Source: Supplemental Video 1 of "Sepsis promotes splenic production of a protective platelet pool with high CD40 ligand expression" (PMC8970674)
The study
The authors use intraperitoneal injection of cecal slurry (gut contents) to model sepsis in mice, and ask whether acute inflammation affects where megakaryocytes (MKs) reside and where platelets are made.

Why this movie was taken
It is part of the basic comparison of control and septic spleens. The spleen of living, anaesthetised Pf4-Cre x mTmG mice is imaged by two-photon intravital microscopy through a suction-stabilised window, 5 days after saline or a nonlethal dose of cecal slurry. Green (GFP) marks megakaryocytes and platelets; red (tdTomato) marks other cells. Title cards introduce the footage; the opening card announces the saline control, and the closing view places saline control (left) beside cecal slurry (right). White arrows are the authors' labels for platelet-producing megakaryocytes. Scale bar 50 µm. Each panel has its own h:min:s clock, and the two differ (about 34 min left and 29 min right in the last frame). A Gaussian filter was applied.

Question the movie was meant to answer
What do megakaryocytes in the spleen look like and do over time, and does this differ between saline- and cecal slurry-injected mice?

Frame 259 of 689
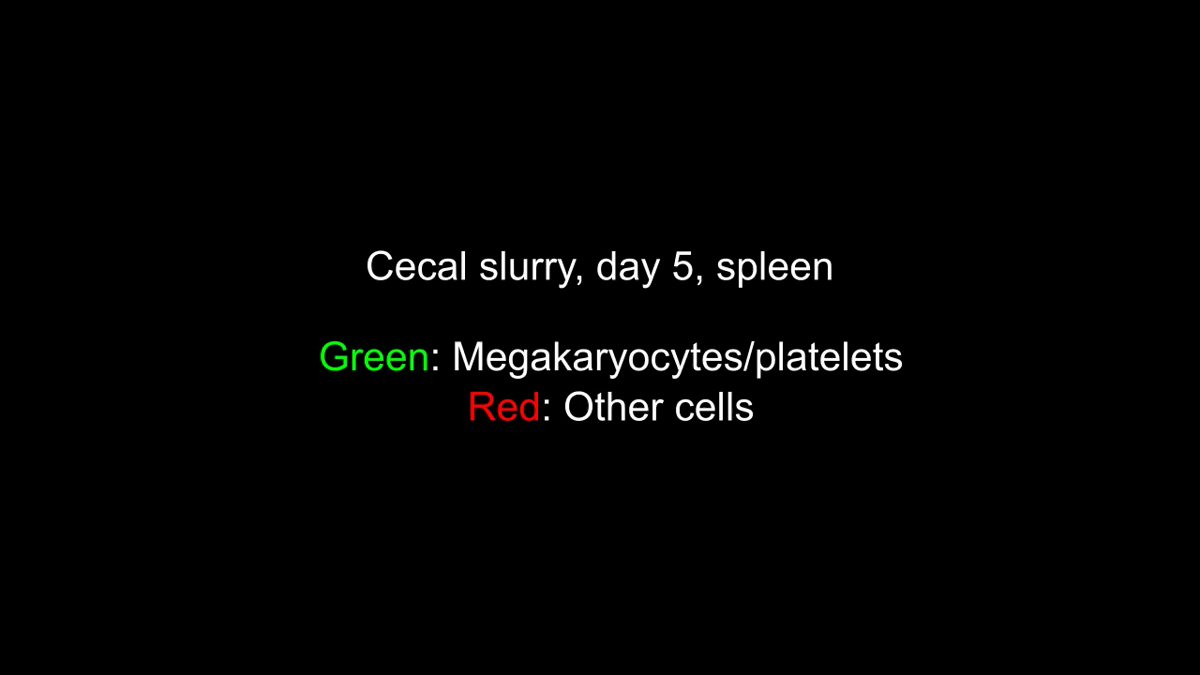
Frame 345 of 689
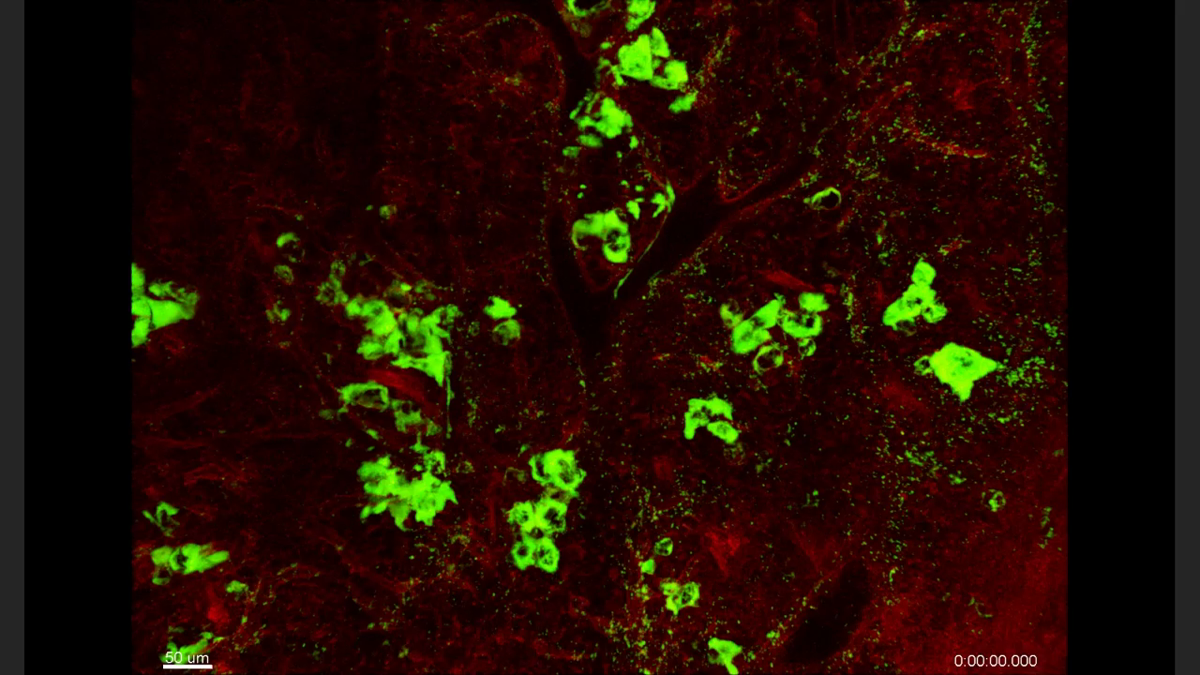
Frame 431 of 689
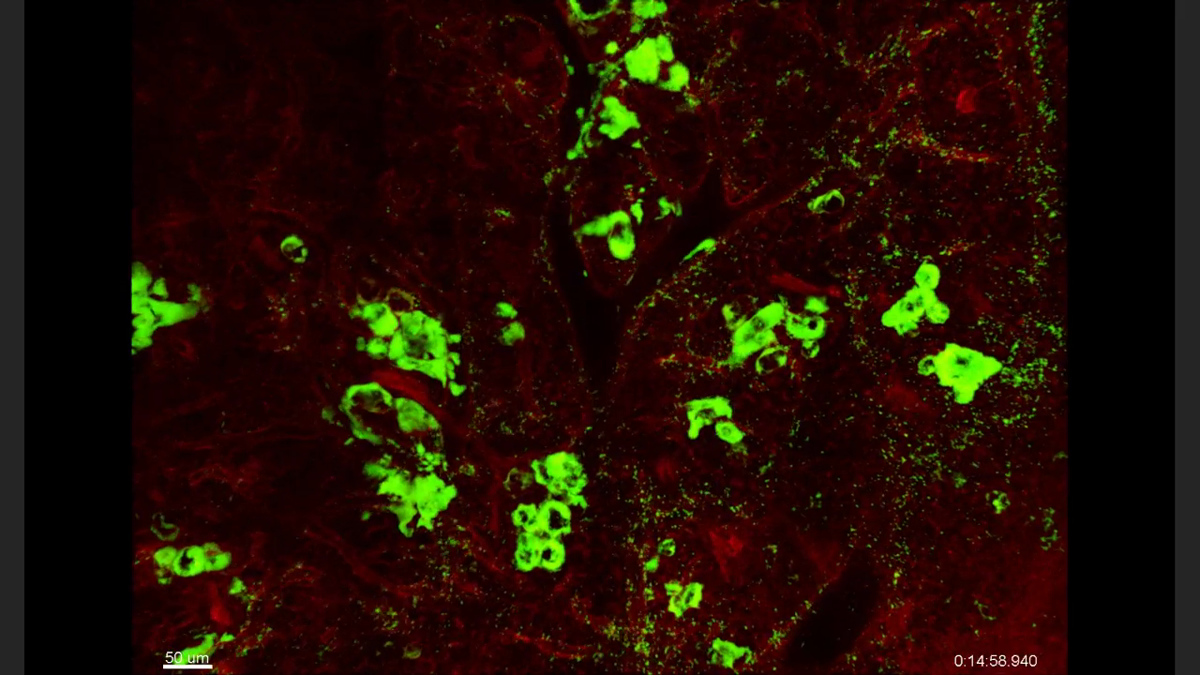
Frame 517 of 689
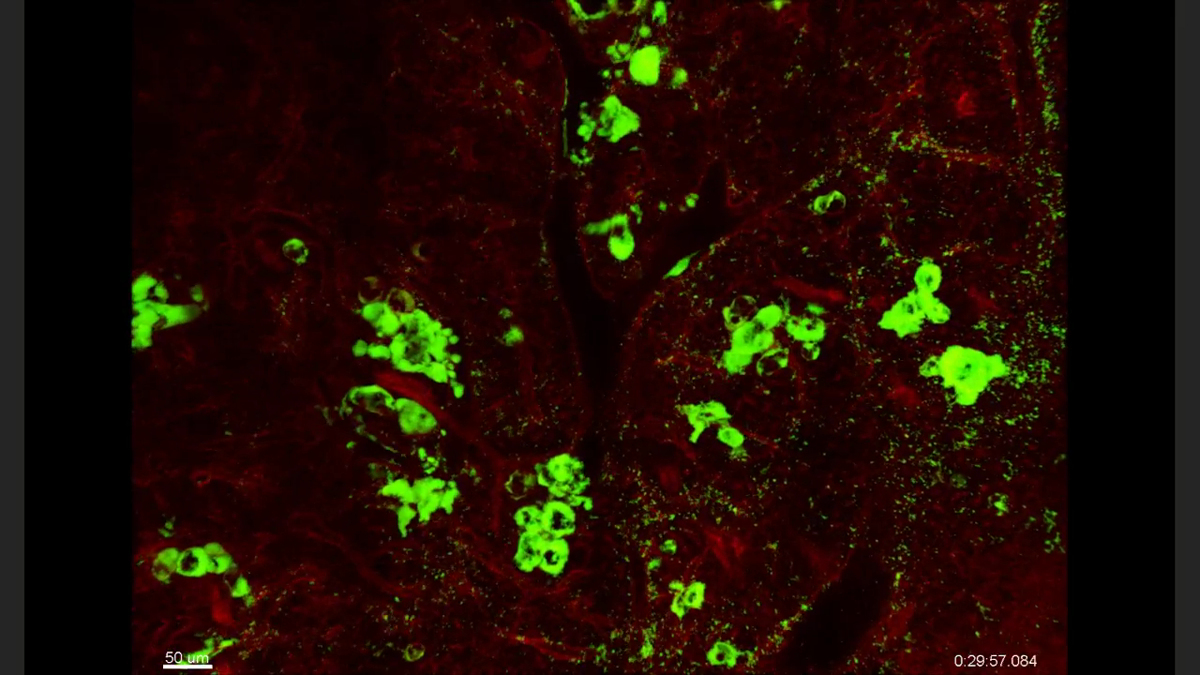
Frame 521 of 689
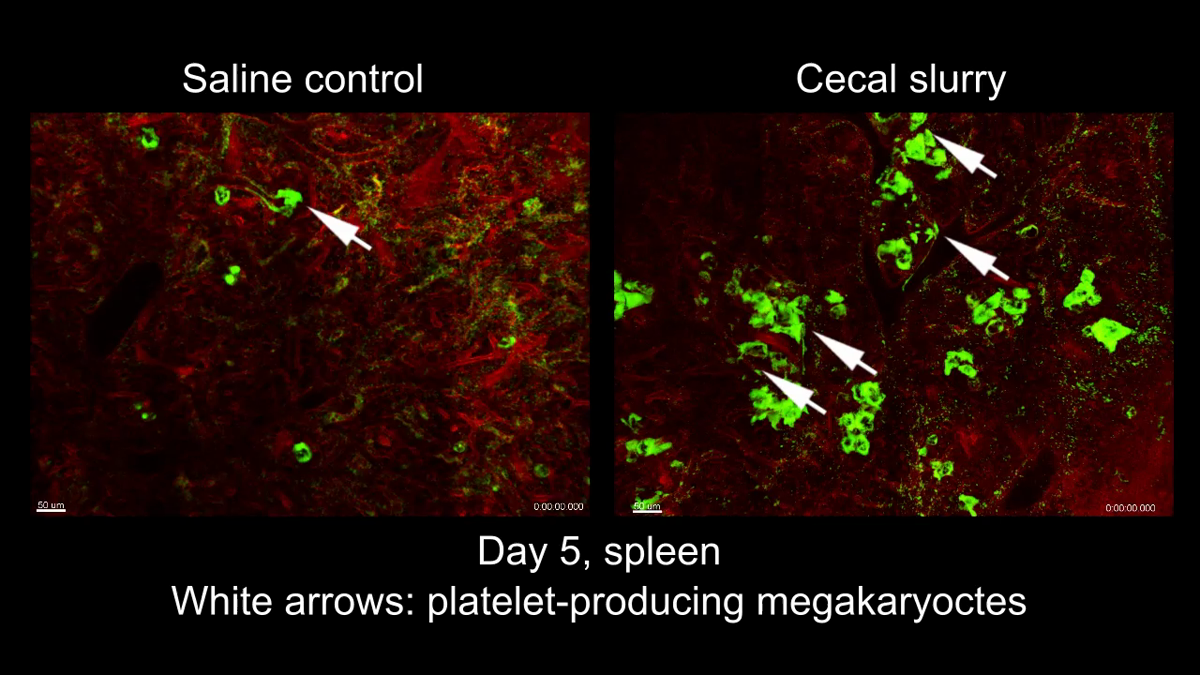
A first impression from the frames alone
One wall site appears to give off several strands in succession while the GFP-positive mass upstream shrinks. Frames: a thin wall strand is present at 0-1 min and a thick piece lies near the fork at 4:32 and 8:27. An elongated strand is seen at 11:43 and is gone by 14:59. A new thick strand is present at 18:14 and 21:29 and gone by 25:23, while the upstream mass breaks into small remnants. Inference: a single megakaryocyte may release its cytoplasm in repeated instalments through one vascular entry point, which is different from one continuous proplatelet or a single rupture. Drift contributes, since neighbouring bodies also change, and the link between mass and strands is not seen throughout.

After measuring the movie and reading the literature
One vessel-wall spot sheds megakaryocyte strands repeatedly
In one septic mouse spleen, green megakaryocyte-derived strands built up at one small stretch of vessel wall and cleared from it three times in 30 minutes (twice fully, once leaving a stub), but the film cannot show that one cell made them all.

What could not be shown comes first. The idea that one megakaryocyte (MK) pays out its cytoplasm in instalments needs the cell to shrink as each strand leaves. It does not: its area declines smoothly, and the upstream fragments drop at only 1 of 3 departures. No bridge links cell to strand after the first minutes. Volume and label tests cannot be run on this file.

What is seen is firm. In this septic spleen a side branch meets a larger dark channel, and an MK sits in the tongue of tissue between them. The clip has 47 distinct time points, about 39 s apart. A fine thread on the tongue's wall thickens near the fork and at 13.0 min trails into the channel; the wall is then empty for three time points. A second strand is long at 16.3 min, with only a stub left at 16.9 min. The stub thickens, peaks at 21.5 min and is nearly gone at 25.4 min. That is 3 clearances of one 50 um stretch, 2 complete and 1 partial. Threshold, drift, focus and bleaching do not explain it.

Is refilling common? I counted fill-and-empty cycles in squares over four spleen panels. Two cycles occur in every panel at the looser cut-off. Three or more occur only at this fork: 2 of 397 filled squares, against 0 of 217 in saline, 0 of 328 in anti-HRP and 0 of 294 in anti-IL-3. The cut-offs were chosen after seeing the event, and a strict one counts 2 cycles on the drawn path.

Nearby mass does fall: the MK to 0.59 and the upstream fragments to 0.11, while 12 of 20 bodies stay at 0.92 or more. Yet most MK loss is on the side facing the other branch, where strands also appear.

I support repeated shedding at one wall site. Rivals that survive are upstream fragments catching at the fork tip, several cells sharing an exit, and extension with retraction for the second event and perhaps the third. Marrow electron microscopy shows that two strands can belong to two cells and that protrusions extend and retract.

The paper marks and counts platelet-producing cells in this field (Fig. 1) and in the Video 4 and 5 conditions (Fig. 4), and shows the saline cell's continuous extensions (Supplementary Fig. 2C). I found no account of serial release in what I read. The claim covers one site in one field of one animal. It says nothing about sepsis as a cause.

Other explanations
1. Fragments shed upstream catch in turn at the fork tip (about 22%). For: the upstream mass breaks up, its largest drop falls at the first departure, the early thread leads towards it, and another piece sits on the opposite wall for 20 min. Against: the streamers at 15.6-16.3 min trail from the wall.
2. Several neighbouring or out-of-plane MKs share the exit: not excluded, and allowed within the best explanation. For: a crowded field and a 10 um stack; in Brown et al. two protrusions seen by light came from two cells.
3. Extension and retraction, or leaving the slab, without shedding (about 15%). Brown et al. saw protrusion and retraction over 20 min. This fits the 16.3 min event, where a stub remains, and is possible for the third, where no trailing strand is seen before the loss; it fits the first least well.
4. Drift, focus, bleaching, repeated frames (about 3%). Drift of about 5 px in all was corrected; red mean falls 7%. Against me: the two lowest frame-to-frame red correlations are at 12.4-13.0 and 15.0-15.6 min, next to the first clearance, but the drop is tiny (0.960 against a median of 0.969).

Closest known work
Nearest opened: PMC6211653 (Brown 2018), marrow intravital imaging plus EM. Same: MK protrusions extend, retract and detach; 52% of intravasating MKs have more than one protrusion, up to four. Differs: simultaneous, not successive at one site; marrow, not septic spleen. What is left as new: one wall site in a septic spleen filling and clearing three times in 30 min.
PMC10572188 (2023, opened): same reporter, fetal tissue; counts bud- and proplatelet-releasing MKs per hour; no repeat release at one site in the passages read.
PMC11186502 (opened): what starts proplatelet formation, not serial release.
PMC8970674: the source, opened. PMC8063926: abstract only.
Could not be opened: PMC5663284, PMC4442434, PMC3526353. The older marrow work on live shedding (Junt 2007), cited in Brown, was not read and may already show repeated shedding.

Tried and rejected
Repeated frames as the cause of the gaps: rejected. Drift and focus: too small. Threshold choice: pattern holds from 60 to 150. MK area stepping down at releases: not found. Upstream drop at releases: 1 of 3. Breakpoint fit of MK shrinkage: uninformative. Chance refilling elsewhere: two-cycle squares occur in every spleen panel, three-cycle squares only at this fork. Same-site repeat in Videos 2, 4, 5: not found.

